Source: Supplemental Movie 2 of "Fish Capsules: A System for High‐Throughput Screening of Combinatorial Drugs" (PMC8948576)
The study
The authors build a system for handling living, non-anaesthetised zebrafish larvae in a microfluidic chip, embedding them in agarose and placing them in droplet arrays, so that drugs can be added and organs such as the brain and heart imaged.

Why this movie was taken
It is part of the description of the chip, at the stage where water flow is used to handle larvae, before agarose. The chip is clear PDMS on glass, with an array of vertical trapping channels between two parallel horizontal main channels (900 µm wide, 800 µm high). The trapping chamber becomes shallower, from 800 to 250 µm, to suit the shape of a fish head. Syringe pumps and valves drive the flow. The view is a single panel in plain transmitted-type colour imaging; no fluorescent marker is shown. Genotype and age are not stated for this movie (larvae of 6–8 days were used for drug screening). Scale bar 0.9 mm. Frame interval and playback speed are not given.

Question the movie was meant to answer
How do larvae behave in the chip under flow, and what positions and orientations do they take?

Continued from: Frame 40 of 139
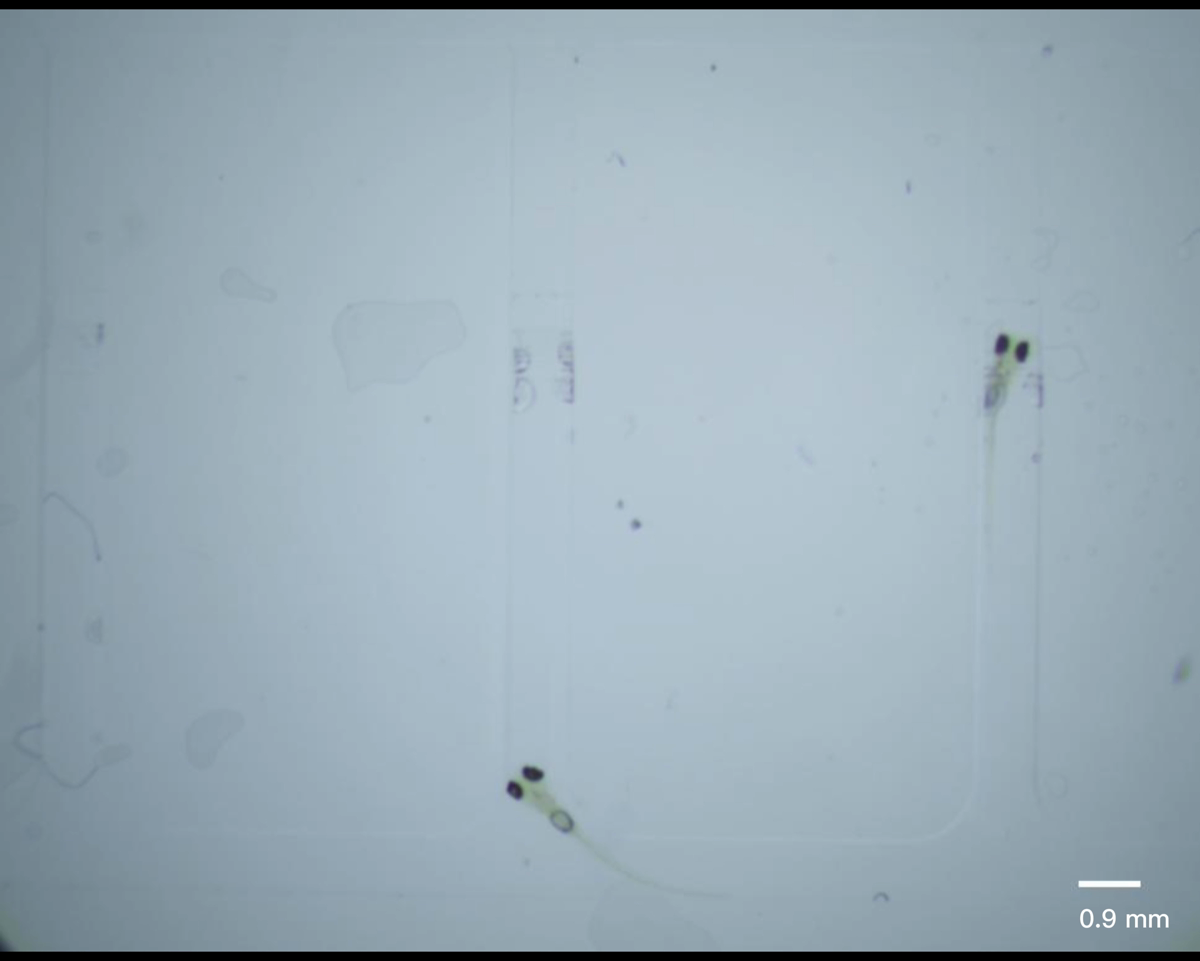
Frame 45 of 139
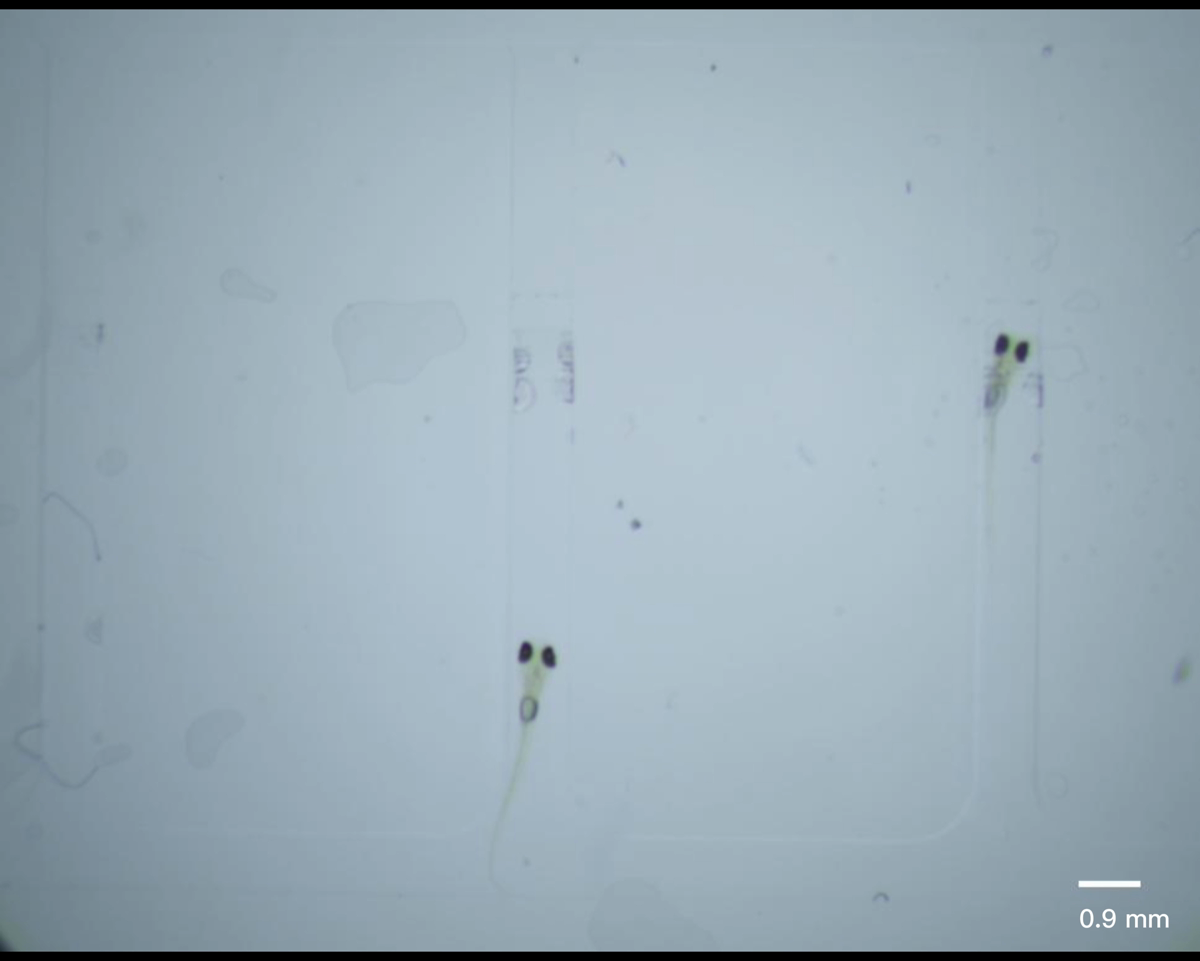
The second larva completes its turn into the empty trapping channel, most likely pulled in by water entering there. Its body axis swings from about 45° off the main channel to nearly parallel with the trapping channel over two frames, as it advances about 0.4 and then 0.8 mm. The near-stop in the previous interval was therefore a pause in entry.

In the next frame it gains only about 0.1 mm, yet its axis tips about 10° past the channel's line and its tail crosses from the upstream side of the mouth to the downstream wall. Main-channel flow probably sweeps the tail, still in the junction, downstream. A weak tail flick is possible, but no tight C-bend or alternating wave follows.

The larva then creeps about 0.3 mm per frame, tail gradually straightening and both eyes visible. It repeats the first larva's head-first entry and slight tilt, suggesting that channel geometry and flow favour this posture. It has not reached the textured region; the first larva stays held.

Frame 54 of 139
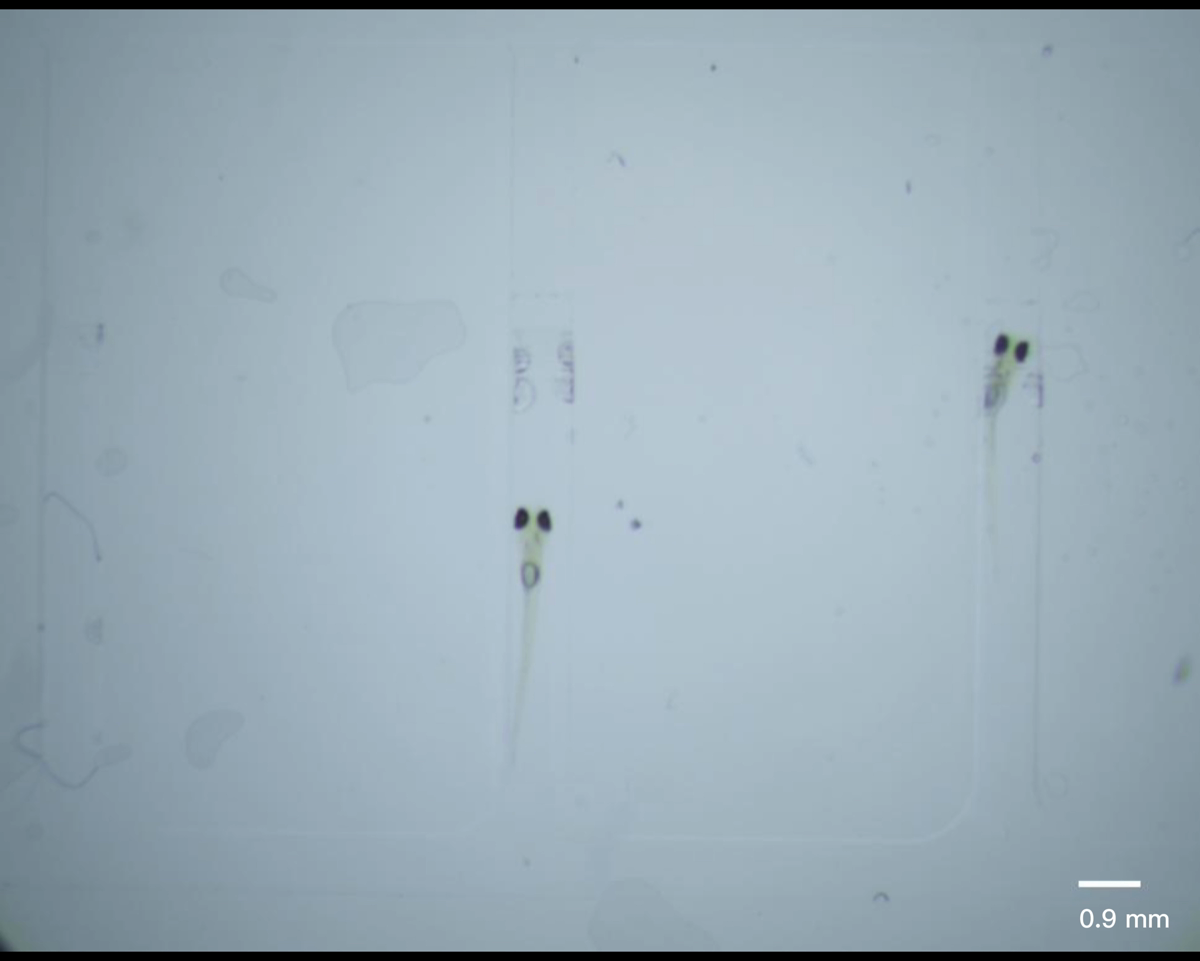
The second larva is now wholly inside its trapping channel, still most likely carried by water, and its body has lined up with the channel. Its advance first fades to under 0.1 mm per frame for five frames, while its tail tip still lies in the main channel. It then goes in steps of about 0.5, 0.1 and 0.35 mm and ends with a jump of about 0.9 mm.

That last jump comes just as the tail tip clears the junction. While the tail still lay in the main channel, crossflow or contact with the corner could have held the animal back; pulses from the pump would also explain the stepwise advance. Short swim bouts between frames remain possible, but the tail loses its hooked tip and straightens smoothly, with no wave or C-bend.

With the first renewed step, as the tail draws in from the downstream corner, the tilt of the head falls from roughly 10° to 3–5°, supporting the idea that crossflow on the tail had tipped the body. Both eyes remain paired across the midline. The head is still about 1.4 mm short of the textured region. The first larva remains held, although the far part of its tail begins to ease off the wall in the same frame as the second larva's jump, by only about 0.05 mm.

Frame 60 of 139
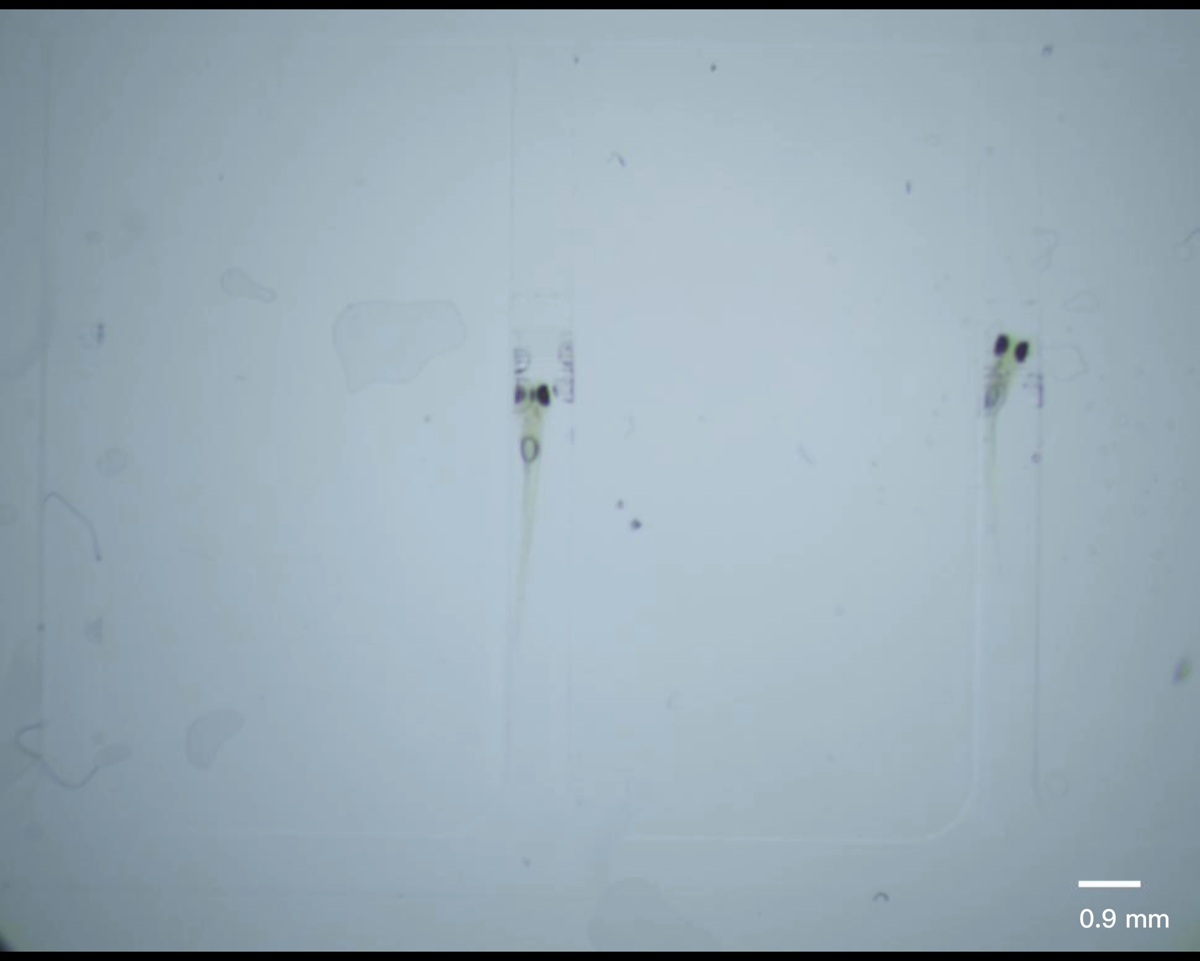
The second larva continues head first up its channel and brings its eyes into the textured region, still most likely carried by water. It gains about 1.8 mm unevenly: steps rise from roughly 0.25 to 0.45 mm per frame, drop to about 0.15 mm for two frames, then return to about 0.4 mm. The slow steps come as its snout nears the textured edge, so contact there could briefly resist the head, though a pump fluctuation fits too. They also come after the tail has left the junction, so tail drag there cannot explain all of the uneven advance.

Its trunk stays nearly aligned with the channel and its tail trails almost straight, without a swimming wave or escape bend, although short bouts between frames remain possible. One eye now looks broken up, probably because the textured wall distorts it, so this is not evidence of rolling.

The first larva stays held. The second is about 0.7 mm short of the matching depth, so its capture is not yet shown.

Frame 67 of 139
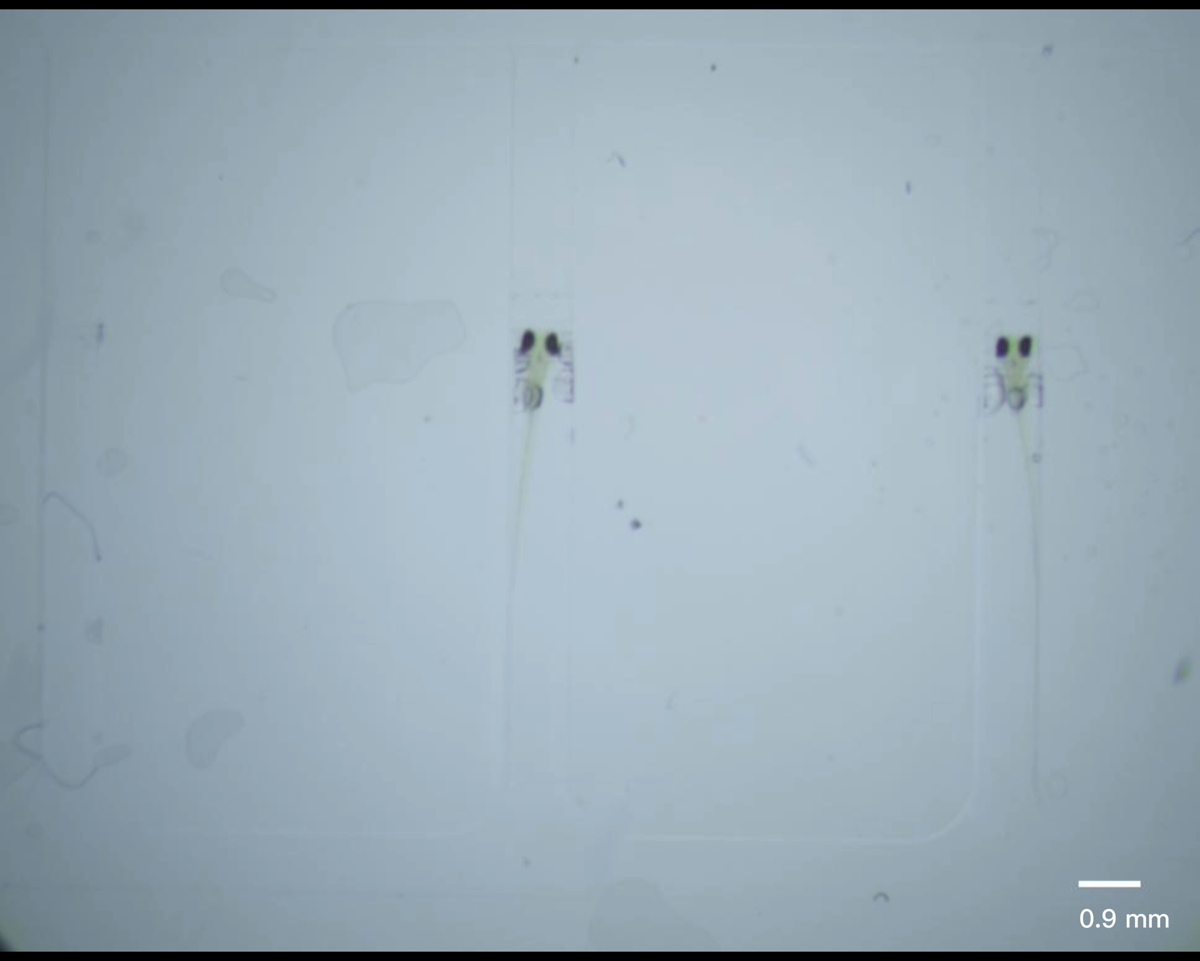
The second larva now appears captured: its head goes in by about 0.2 then 0.5 mm and stops within one frame, eyes at the same depth as the first larva's, then stays there. Two animals stopping at the same depth makes the narrowing chamber a better explanation than each choosing to rest. Both its eyes look whole again, confirming that the broken-up eye was an effect of the textured wall.

The first larva then straightens without moving farther in. Its tail, which had been easing off one wall, swings across the channel over the two frames in which the second larva lodges. Its trunk follows three frames later, mostly in a single frame, turning about 20–25° about the held head until the eyes sit level across the channel. The trap therefore limits advance but still lets the body pivot. The distance between its eyes also widens by about a tenth, so the head probably rolled closer to level as well. The tail swing coincides with the second trap filling, so redirected flow pushing the flexible tail is the simpler explanation; a muscle-driven bend remains possible. No C-bend or repeated tail beat appears.

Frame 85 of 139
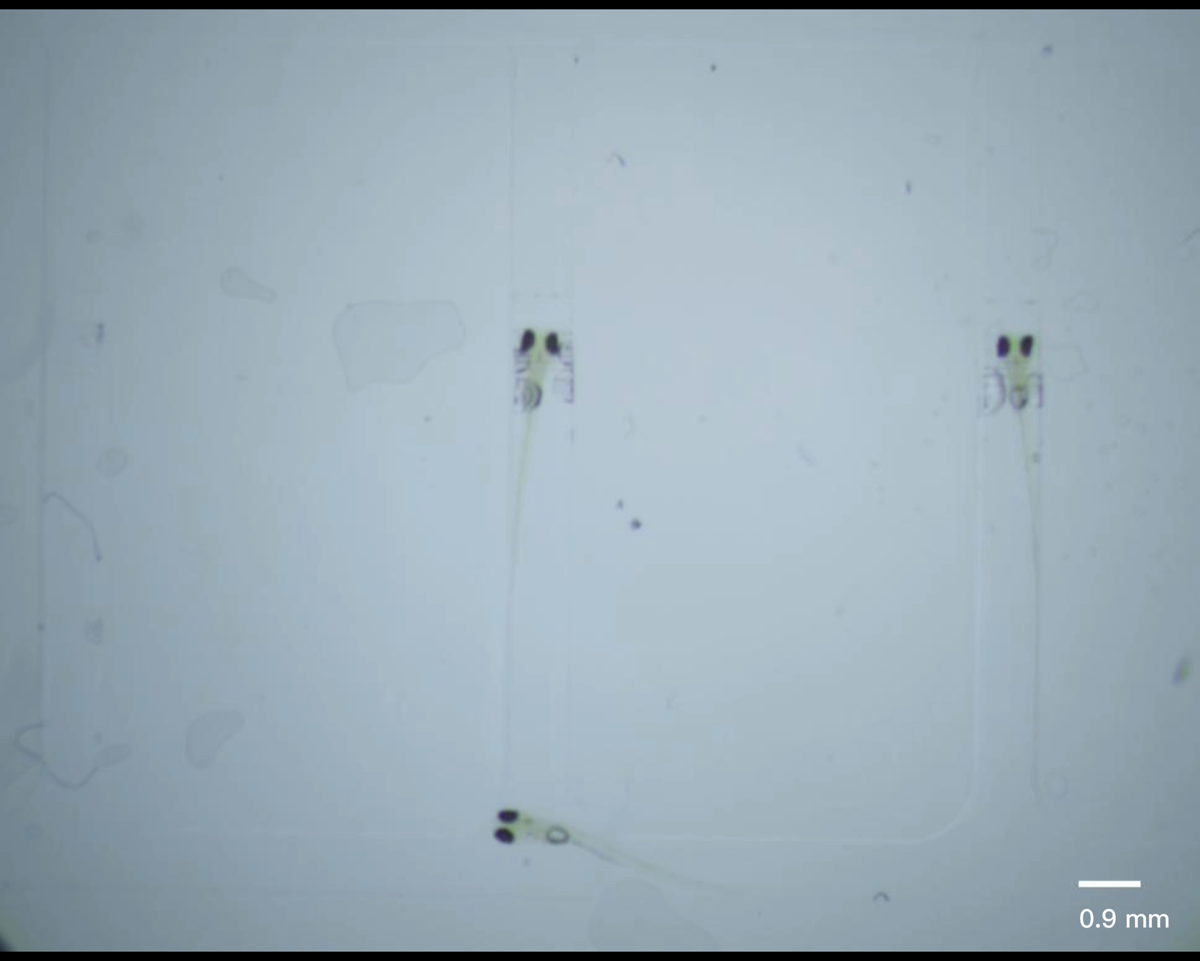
A third larva enters the main channel head first at frame 75 and rolls about its long axis while water most likely carries it along. Beside the first occupied channel its eyes start about 0.31 mm apart, then close to about 0.21 mm over four frames. The swim bladder shifts off the midline and a dark body stripe comes out along one side, as expected for a roll of roughly 50°. It recovers only partly by the end, when the eyes are about 0.29 mm apart. Uneven flow at the occupied mouth could have twisted it. In other work, tilted larvae right themselves by a vestibular reflex that bends the body slightly near the swim bladder (PMC10006170), but such a small bend cannot be recognised here.

The larva advances only about 0.4 mm over three frames at that mouth, then 3–3.5 mm in each of the next two such intervals, until its eyes reach the far side of the second occupied mouth. Its tail trails in a gentle curve without a C-bend or alternating wave, though swim bouts could have added to the fast steps.

Its head lies nearer the trapping side at both junctions and swings away by up to about 0.5 mm between them. Water probably still leaks past the held bodies and tugs on the head, too weakly to pull the larva in; steering is also possible.

Both captured larvae barely move as it passes, and the first keeps its straightened posture.

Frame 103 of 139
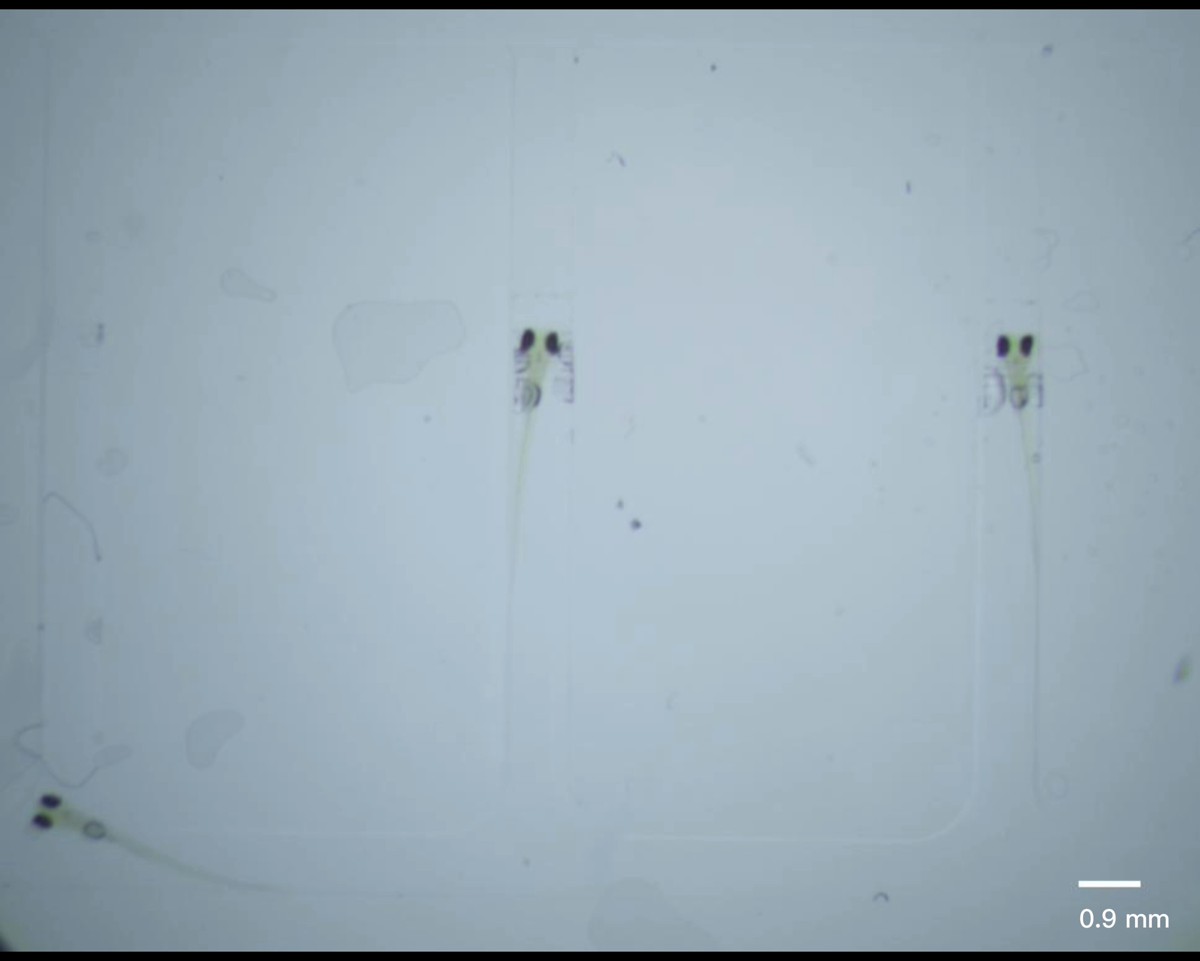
The third larva passes the second occupied channel, rights itself from its roll and brings its head into the mouth of the next trapping channel, which looks empty. Its eyes close again to about 0.24 mm apart beside the occupied opening, then spread to about 0.32 mm as it moves on, and the swim bladder returns to the midline. The roll deepens at both occupied mouths and eases away from them, so the flow there may twist the body, with vestibular righting helping afterwards.

The larva gains only about 0.4 mm over three frames beside the occupied opening, matching its pause at the first one, then about 1.8 mm in each of the next two such intervals as its head drifts away from the trapping side. The repeat supports leakage past held bodies tugging on the head.

Approaching the new opening it slows over three frames and then slips tail first about 1 mm in a single frame, without turning round, before moving forward again. The second larva also backed up before entering its trap, so a brief backflow carrying the body fits better than swimming. In the last frames its head shifts about 0.5 mm toward the channel and its axis tilts from roughly 10° to over 20°, while its tail trails in one smooth curve without a C-bend. Active steering remains possible, and the turn is incomplete.

Both captured larvae stay still.

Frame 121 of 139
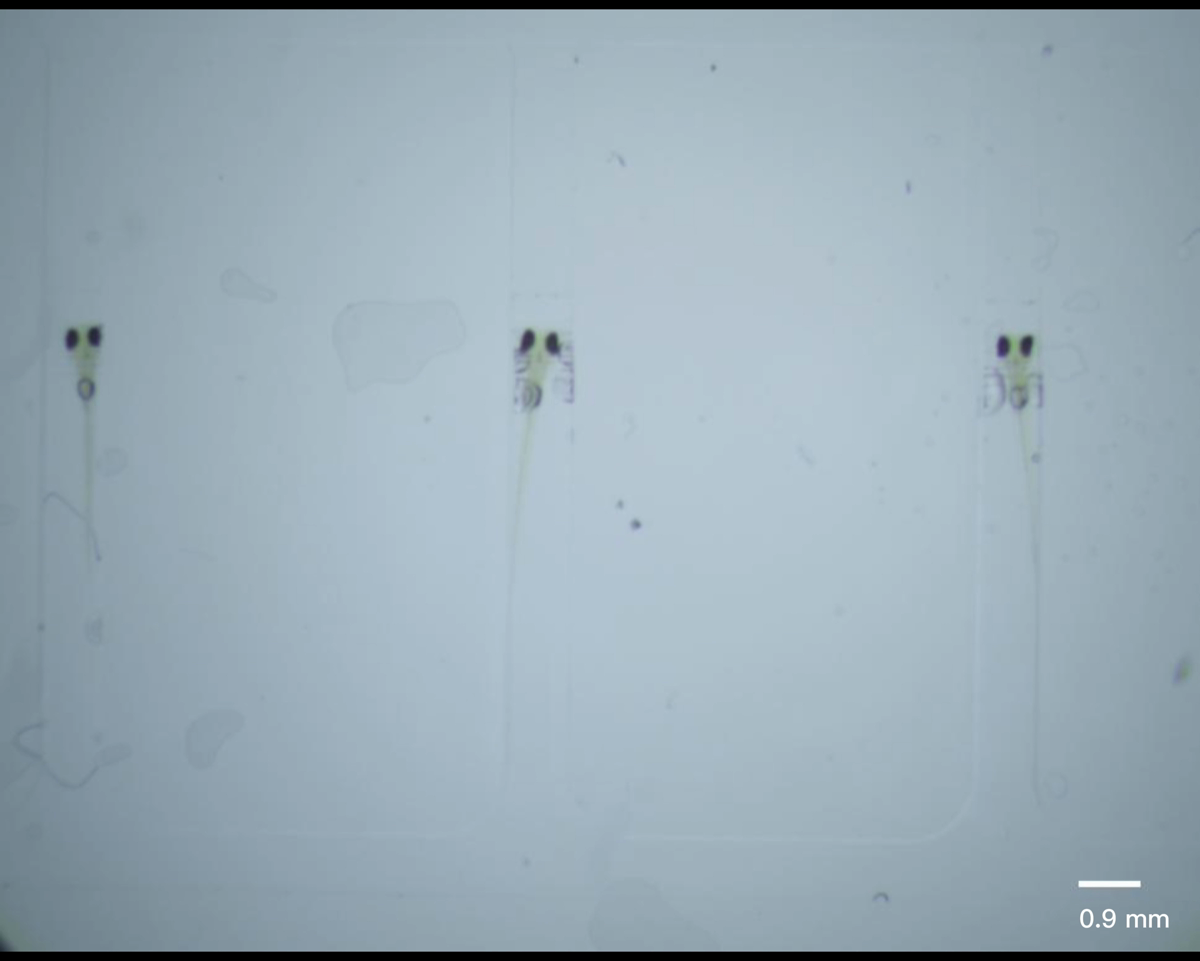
The third larva completes its turn and becomes lodged in the third trapping channel, most likely drawn in by water entering there. Its body axis swings from over 20° off the main channel to within about 15° of the trapping channel in three frames, then lines up almost fully. Its head leads and the tail straightens behind it, with no visible swimming wave or C-bend.

Its advance falls steadily from about 0.8 to 0.4 mm per frame and then stops within one frame. A smooth decline without bursts suits a body carried by flow that weakens as the head fills the narrowing channel better than separate swim bouts. This is faster than the second larva's creeping entry and has no pause. With two channels occupied, more flow may pass through this one, although a pump change could also add speed.

Its eyes stop within about 0.1 mm of the other larvae's depth and stay there. The trap wall here carries only a faint mark on one side, level with the eyes, so the narrowing chamber explains the stop better than the coarse texture seen in the other two traps. All three larvae now lie head first with paired eyes, apparently upright and quiet, and the earlier two do not respond visibly.

